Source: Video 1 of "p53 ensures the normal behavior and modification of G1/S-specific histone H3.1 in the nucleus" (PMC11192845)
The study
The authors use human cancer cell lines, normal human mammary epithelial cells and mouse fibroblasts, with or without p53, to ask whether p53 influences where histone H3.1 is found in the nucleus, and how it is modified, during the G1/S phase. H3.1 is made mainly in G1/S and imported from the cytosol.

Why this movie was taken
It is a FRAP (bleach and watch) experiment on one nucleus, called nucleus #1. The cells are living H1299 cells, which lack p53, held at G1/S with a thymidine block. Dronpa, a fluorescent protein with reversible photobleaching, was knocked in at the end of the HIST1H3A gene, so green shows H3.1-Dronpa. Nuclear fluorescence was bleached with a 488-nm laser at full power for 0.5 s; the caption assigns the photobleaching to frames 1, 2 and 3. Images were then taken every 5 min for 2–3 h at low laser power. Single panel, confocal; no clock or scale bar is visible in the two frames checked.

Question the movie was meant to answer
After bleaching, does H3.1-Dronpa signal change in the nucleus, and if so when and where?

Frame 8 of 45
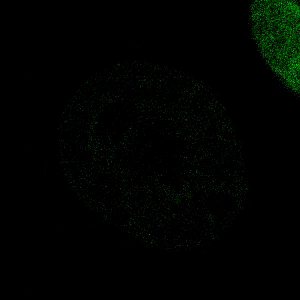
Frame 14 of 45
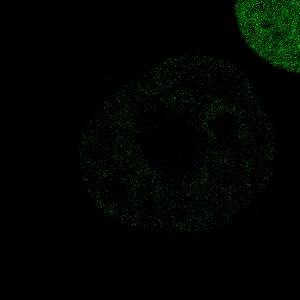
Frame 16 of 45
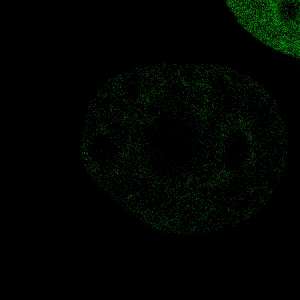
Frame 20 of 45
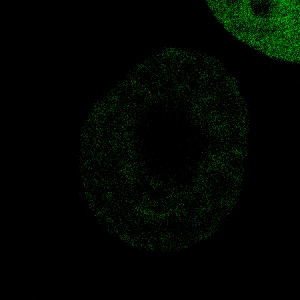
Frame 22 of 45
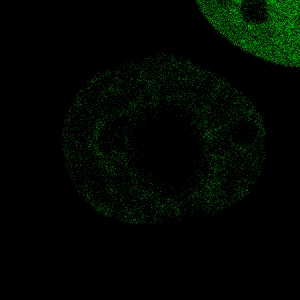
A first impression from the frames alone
A large chromatin-poor zone appears after bleaching and stays put while the nucleus turns around it. Seen: by frames 9-11 a dark area wider than the pre-bleach central nucleolus is present. It grows toward half the nuclear length and stays nearly still while the nucleoli make about two turns. In frame 44 a separate central nucleolus probably lies beside it. In frames 42-45 the nucleus looks horseshoe-shaped, with the zone open to the edge. Established: centrosome/Golgi complexes, vacuoles and aggresomes can indent nuclei. Inference: something fixed in the cell presses into the nucleus from above or below, and the nucleus rotates over it. A progressive deep indentation like this is not mentioned in the background and would bias any whole-nucleus recovery measurement.

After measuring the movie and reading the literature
A dark dent deepens while the nucleus rotates
In one living cancer cell (1 of 8 bleached nuclei), a large round area without the labelled histone opened in the nucleus and stayed nearly in place while the nucleus turned about two full times, probably because something in the cytoplasm was pressing into it.

A nucleus is soft enough to be dented by what lies beside it, and in a flat cell the pressing object may lie above or below. This movie appears to catch such a dent in one nucleus of eight bleached. The proof that it is a dent cannot be run here: there is one label, one plane, and no marker for envelope, DNA or centrosome.

Before bleaching, nucleus #1 has a small irregular central nucleolus. From about frame 8 a rounder, emptier zone replaces it, going unevenly from about 4% of nuclear area to 16-27% late. It is darker than nucleoli: about 1-2% of the nuclear median in frames 28-43, while small nucleoli read 12-26%. In frame 44 a likely central nucleolus is seen beside it.

The nucleus meanwhile makes about 2.1 turns. During the first turn the zone lies near the turning centre, so its stillness proves little. The useful test is frames 28-45, about 0.8 turn, when the zone is off-centre: its offset is steadier in the image (SD about 8 px per axis) than in a frame turning with the nucleus (12 and 26 px). When the nucleus moves up by some 30 px, the zone is left behind and opens at the lower edge. Against a strictly fixed body, the zone follows the nucleus in x (r=0.88).

What presses is untested. The centrosome with microtubules and Golgi leads, since it can lie over or under the nucleus in S phase (PMC7290758) and gathered microtubules dent nuclei (PMC10076026). A vacuole or engulfed cell would look alike, and focus drift could exaggerate the growth.

No other movie (0 of 5) shows the same form. V2 has a clear late notch, which reaches only nucleolar darkness, and V3 an uncertain one. The four bleached p53 QM nuclei show no dark zone, but one unbleached neighbour in V4 and one in V6 have notches. These may be ordinary shape changes, so they only suggest that neither full bleaching nor lack of p53 is needed for a notch.

The source figure shows the zone at 45, 85 and 195 min without comment; searches of text and review file found no mention. A whole-outline mean at frame 40 would read 0.203 instead of 0.269 of the start, but Fig 4 plots no recovery curve. The observation stands, with its stillness well tested only late; indentation is likely, its cause open.

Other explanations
The first two name the body or a contributing cause, so likelihoods overlap.
1. Vacuole, macropinosome or engulfed cell as the pressing body: about 30%. For: round, large, nearly signal-free; entotic hosts have crescent nuclei (PMC7563411, abstract only). Against: no second labelled nucleus in the zone, but a dead, unlabelled or out-of-plane one would be missed.
2. Focus drift through an existing hollow as the main cause of apparent growth: about 20-25%. For: one plane, uneven growth, the central nucleolus leaves view, the hull loses some area. Against: by eye the rim and small nucleoli stay sharp and area is mostly within 10% of the start. It would not remove the hollow.
3. Enlarged nucleolus or other intranuclear body: about 5%. Against: late zone does not turn with the nucleus, is darker than nucleoli, opens to the edge. The first turn alone does not exclude it.
4. Bleach pattern or uneven recovery: under 3%. A bleached chromatin patch would turn with the nucleus.
5. Laser dose as a trigger of the dent: about 10-15%, not testable. Against: notches in two unbleached neighbours, which also received imaging light and have a different form.
6. Optical obstruction: under 2%. No blank there in frame 1.

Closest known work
Nearest, PMC10076026 (opened, passages): gathered microtubules indent nuclei through SUN1/LINC after actomyosin disruption or on soft gels. Same: cytoplasmic structure dents a nucleus. Left as new: one time-lapse of a growing dark zone that keeps its place while the nucleus turns.
PMC7290758 (opened, passages): in S phase the centrosome lies at the nuclear centre on its ventral or dorsal face. Same place and phase; no dent or rotation in passages found.
PMC7262599 (opened, passages): centrosomes go to a central place under the nucleus in G2/prophase U2OS cells; no dent in passages seen.
PMC10120019 (opened, passages): lipid droplets indent hepatocyte nuclei, 1-5 um radii; no rotation in passages seen.
PMC7563411 (abstract only): crescent host nuclei in entosis. PMC9107791 (abstract only): yeast nucleus engulfs a cytoplasmic globule.
Recalled, not tested: donut-shaped nuclei around centrosomes (paper not available) and dynein-linked nuclear rotation (not returned).

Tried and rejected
Bleach pattern, saturation, repeated frames and a fixed optical shadow were tested and rejected. An ordinary nucleolus is rejected for the late zone only. The automatic detector on other movies worked for V2 and partly for V3 lower, but lost or merged nuclei in V3 upper, V5 and V6; those were judged by eye, and its failures are not counted as negatives. Zone outlines in frames 2-3 are noise. The wall width in my first draft (15-20 px) was too high; the profiles give about 11-15 px. No p53 effect is claimed: dark notches in 2-3 of 4 bleached nuclei without p53 and 0 of 4 with p53 QM are too few, and two unbleached QM neighbours have notches.

